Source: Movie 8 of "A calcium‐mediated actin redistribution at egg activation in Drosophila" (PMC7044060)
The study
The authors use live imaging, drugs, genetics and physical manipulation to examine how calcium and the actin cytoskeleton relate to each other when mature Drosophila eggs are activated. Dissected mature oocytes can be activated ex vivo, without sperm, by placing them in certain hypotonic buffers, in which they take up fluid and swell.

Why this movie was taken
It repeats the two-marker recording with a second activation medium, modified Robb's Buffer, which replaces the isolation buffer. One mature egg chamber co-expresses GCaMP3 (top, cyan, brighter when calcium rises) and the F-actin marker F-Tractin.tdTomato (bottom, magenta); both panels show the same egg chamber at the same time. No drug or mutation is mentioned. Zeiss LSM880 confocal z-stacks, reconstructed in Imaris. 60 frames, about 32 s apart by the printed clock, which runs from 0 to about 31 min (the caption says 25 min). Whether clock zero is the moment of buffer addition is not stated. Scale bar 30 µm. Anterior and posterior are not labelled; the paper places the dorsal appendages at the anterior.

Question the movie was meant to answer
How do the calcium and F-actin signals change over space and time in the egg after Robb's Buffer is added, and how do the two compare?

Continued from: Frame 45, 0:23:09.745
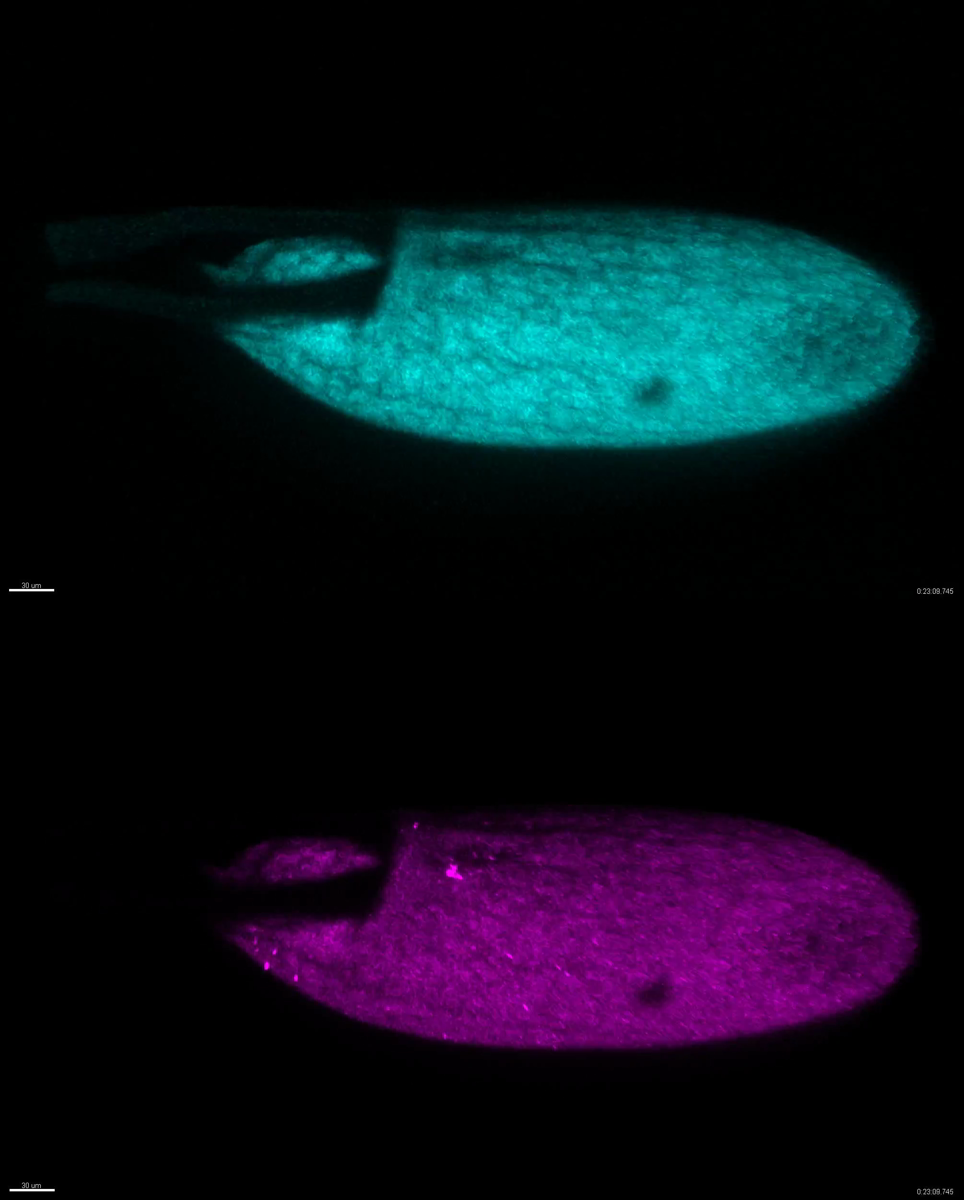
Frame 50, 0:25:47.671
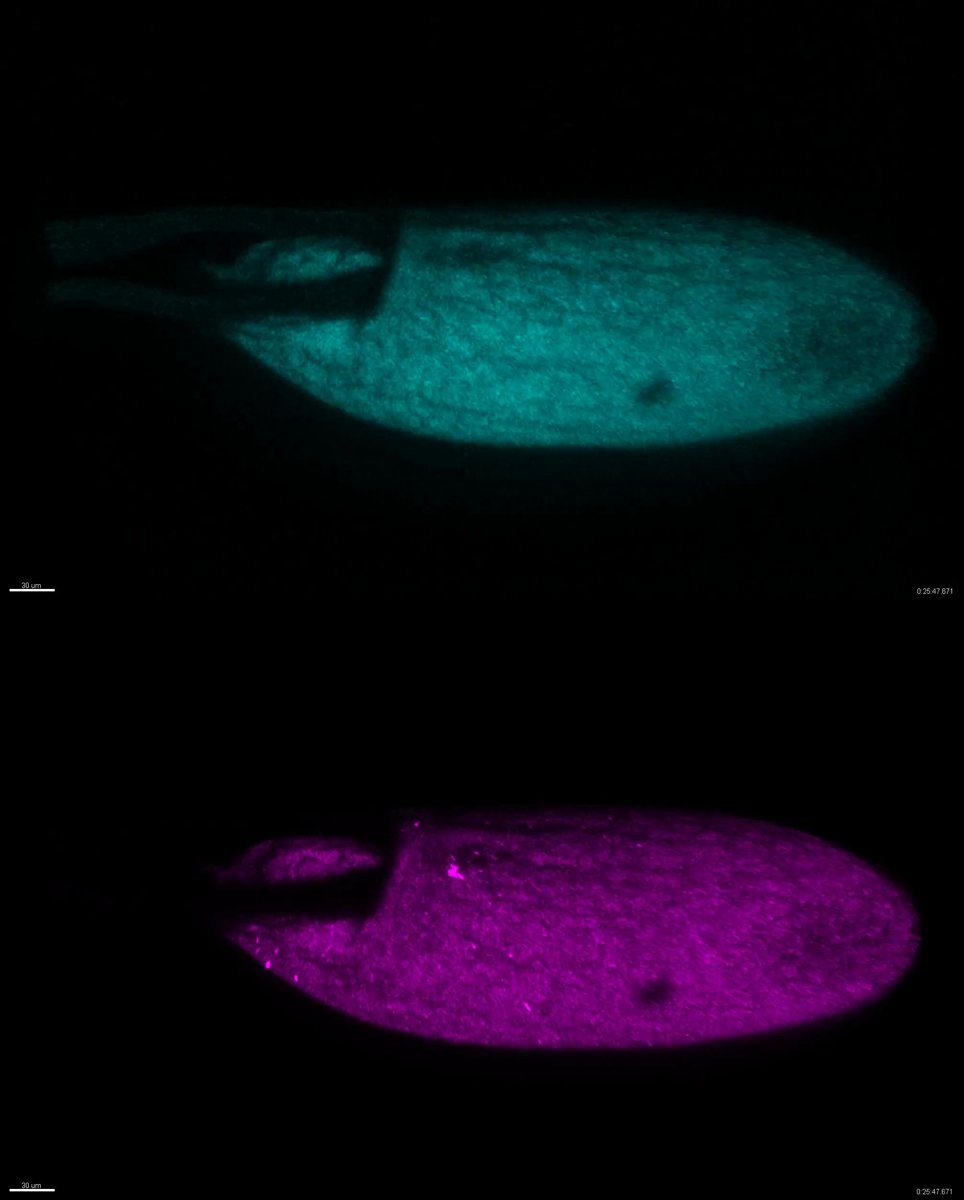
The egg's calcium recovery is now clear and faster. GCaMP3 falls steadily along the whole egg in under three minutes, by about a third at mid-egg and by nearly half at both poles, far more than in the previous interval. Clearance by plasma-membrane and store pumps is therefore probably outpacing entry and release. No sharp front crosses the egg yet, but the fall is again led by the two ends, the posterior tip furthest, so recovery follows the order in which the regions rose.

F-Tractin does not follow calcium down. Its diffuse signal is almost flat, losing only about 2%, which makes focus loss or another shared optical change an unlikely explanation for the GCaMP3 drop, and the drop's late acceleration argues against bleaching. The cortex neither rebuilds diffuse F-actin nor loses much more of it as calcium falls, so the dispersed state does not need peak calcium to persist. The bright dorsal cluster and anterior-ventral foci persist, while mid-egg puncta still change. The dorsal creases remain, without obvious swelling.

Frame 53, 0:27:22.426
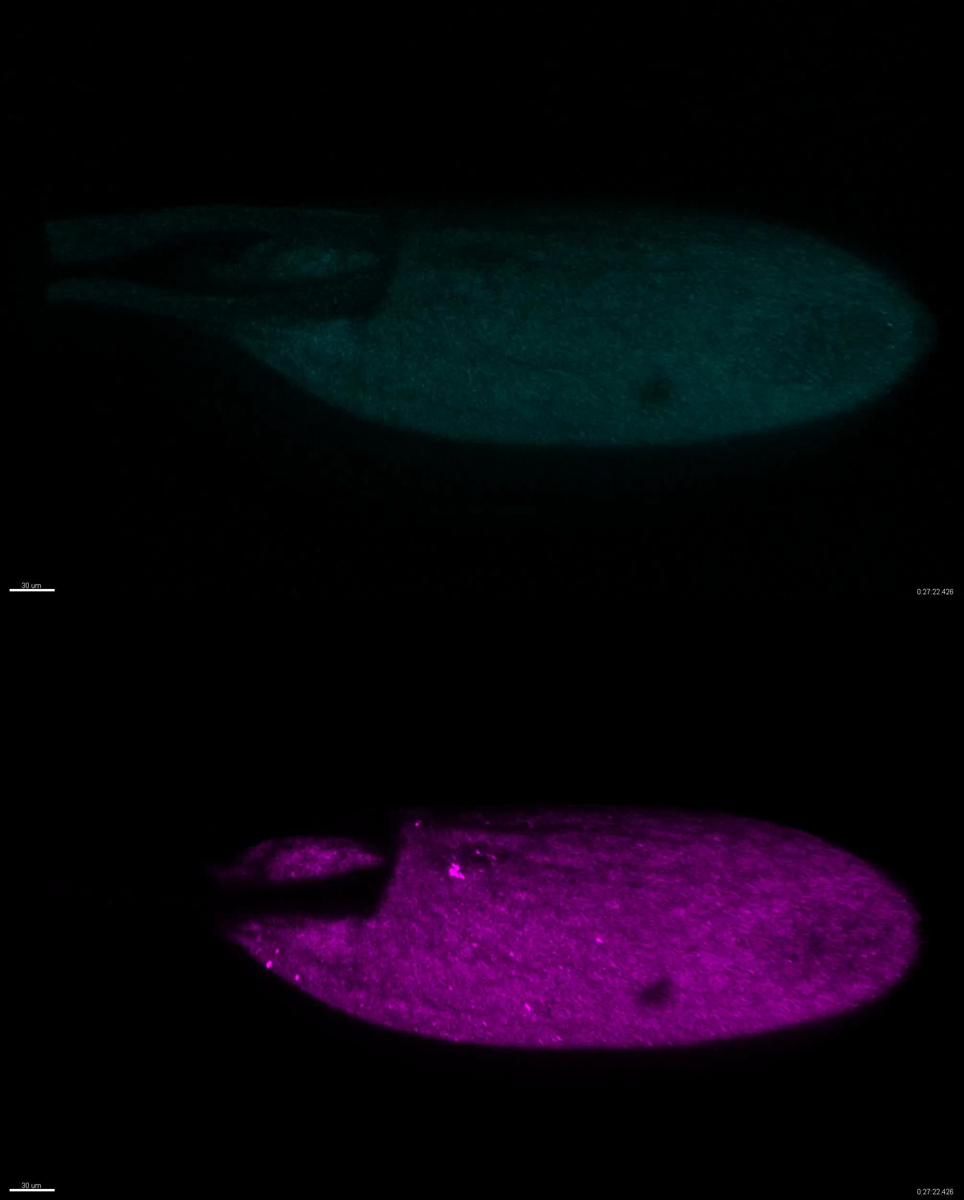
The egg switches off its high-calcium state from both ends. GCaMP3 first collapses at the posterior end, by 26:19, and a clear front reaches mid-egg about half a minute later, at roughly 3 to 4 µm/s. By 26:51 the anterior tip and the cytoplasm between the appendages have also nearly finished falling, while a band behind the appendages is still high. That last band, the same part of the egg that was last to rise, has collapsed by 27:22. The slow decline of the preceding minutes thus ends in a closing pair of recovery fronts that mirrors the rise, although the anterior one is seen in a single image.

This speed is too fast for calcium diffusion alone. Calcium probably sustained its own release, so once the slow decline took the ends below threshold, release shut off there and neighbouring cytoplasm followed as pumps cleared it. Alternatively, each region may simply time out at a similar interval after its own rise, or entry channels may shut down in sequence.

F-Tractin stays level throughout, with no front and no regain, so the cortex does not rebuild its diffuse actin as calcium is switched off. The dorsal cluster and creases persist.

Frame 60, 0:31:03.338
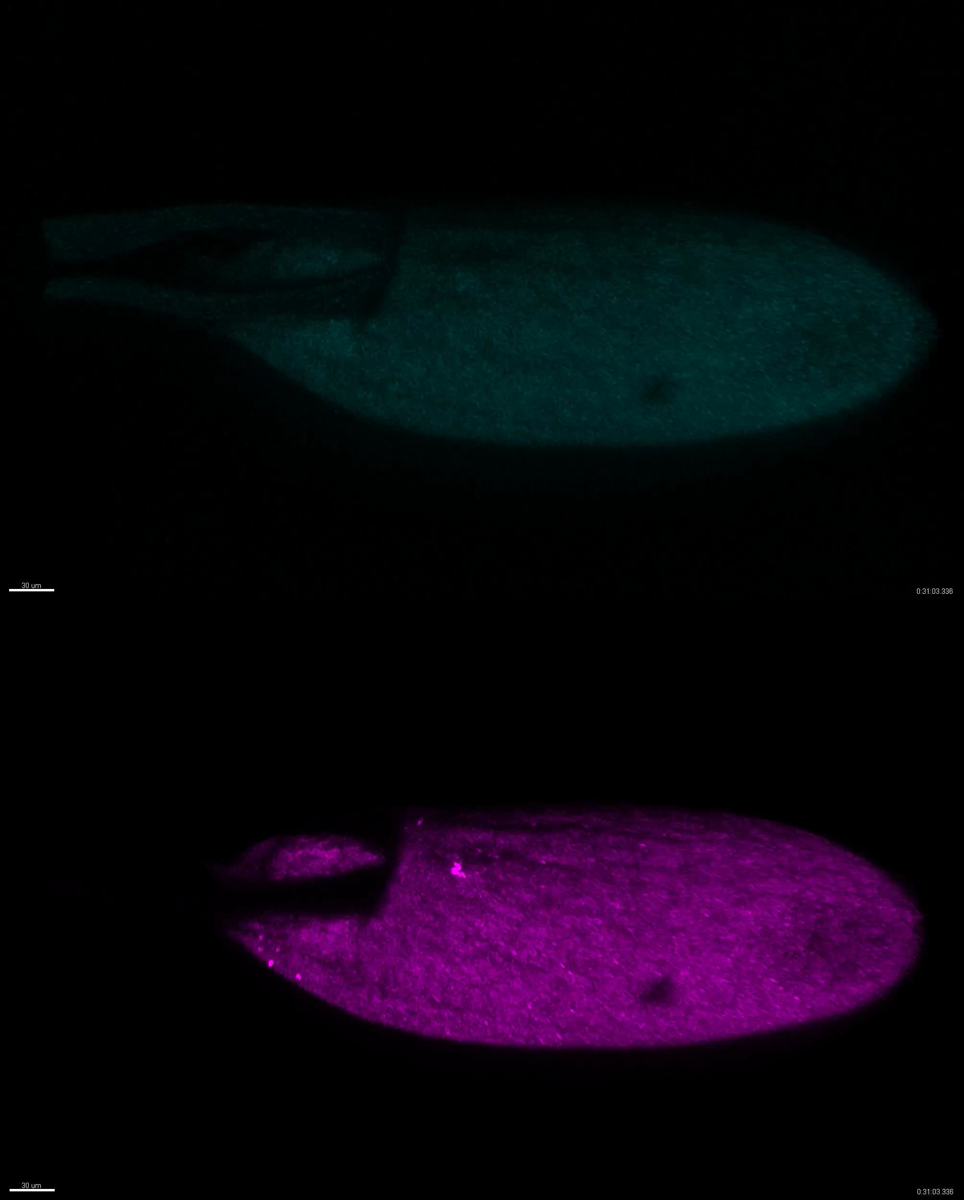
The egg has reached a stable low-calcium state. GCaMP3 stays at its post-recovery level for more than three minutes, with no second wave and no excess at either pole. The mid-egg settles somewhat above the quiet band of the first frame, roughly one and a half times its displayed signal, so the new steady level may be slightly higher than the resting one, although changes in the surface or display could contribute. Pumps now appear to balance any remaining entry or store leak, and the stores are probably refilling. One prolonged rise and recovery, rather than repeated oscillations, matches the single transient wave described in other work on *Drosophila* egg activation (PMC7252351).

F-Tractin is essentially unchanged, drifting down by about 1%, so the cortex keeps its lower, more even diffuse actin after calcium has recovered. The large dorsal cluster persists, while mid-egg puncta and short streaks keep changing, suggesting small actin foci still turn over in the quiet cortex. Lengthwise creases remain without obvious swelling. Overall, calcium rises and falls in fast waves from both ends, and the F-actin change follows as a much slower loss from both ends that is not reversed within the recording.

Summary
The mature oocyte responds to Robb's Buffer with one prolonged calcium transient, followed by a slower wave of cortical actin change. In earlier work, mechanosensitive entry through Trpm starts such a rise and IP3 receptor release spreads it (PMC7252351). Here calcium is already high in the posterior half and around the anterior tip at clock zero. The two fronts meet by about 95 s, then GCaMP3 climbs without a new wave until about 18–20 min, probably because entry or release exceeds pumping. It declines slowly from then, poles first, faster by 25:47, and recovery fronts from both ends complete the fall by 27:22. Calcium then stays low to 31 min.

F-Tractin falls in a front from the posterior pole during the first minutes, at about 0.3 µm/s, and from about 7:30 in a second front from the anterior tip, at about 0.5 µm/s. They meet at mid-egg at about 12–13 min, when creases form and the anterior cortex is pulled posteriorly. The mid-egg then fades slowly. F-Tractin is almost level from 23 min and does not recover as calcium falls. The loss probably reflects actin dispersal, with little bleaching. The outline shows no obvious swelling, which may have preceded recording.

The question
The movie largely answers this. Calcium fronts spread from both ends (0:00 to about 1:35), a plateau rises (7:22, 18:57), and a poles-first decline ends in closing recovery fronts (25:47 to 27:22). F-actin reorganises in the same two-ended geometry but later and several times more slowly: posterior by 3:09 to 7:22, both ends by 11:34, mid-egg by 14:44. The mid-egg cortex changes roughly 11 minutes after calcium rose there, while calcium is still high. The mid-egg holds or brightens slightly until the fronts reach it, and GCaMP3 does not fall with F-Tractin, so bleaching and focus are poor explanations. The step at about 12:40 coincides with surface movement, so its size is uncertain. The start of both responses was missed, and one untreated egg shows order, not whether calcium causes the actin change.

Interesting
1. Calcium and F-actin both change from the two ends inward. The anterior may hold a second mechanically sensitive site, or dissection may have stressed it. The shared geometry is fairly certain; the causes, and what sets the slow actin speed, are not. Test: record before buffer addition in many eggs, press the anterior locally, compare Trpm mutants, and block calcium release after its front has passed.

2. Recovery ends in a posterior front at roughly 3–4 µm/s, faster than either rise front, and the anterior tip also shuts off before the band behind the appendages. Calcium-dependent release may collapse below a threshold, or each region may time out after its own rise. The posterior front is fairly certain, its speed approximate at 32 s sampling, and the mechanism a guess. Test: image faster, and block IP3 receptors, entry or SERCA during the plateau.

3. Creases form and the dorsal-anterior cortex jerks about 4 µm posteriorly as the actin fronts meet, while the appendages and posterior pole stay put. A weakened or locally contracting cortex may be buckling or pulling away from the eggshell. The reshaping is clear; its link to actin is uncertain. Test: add membrane and myosin markers, stabilise actin with phalloidin or inhibit myosin, and use untagged tdTomato to control for bleaching and shape.

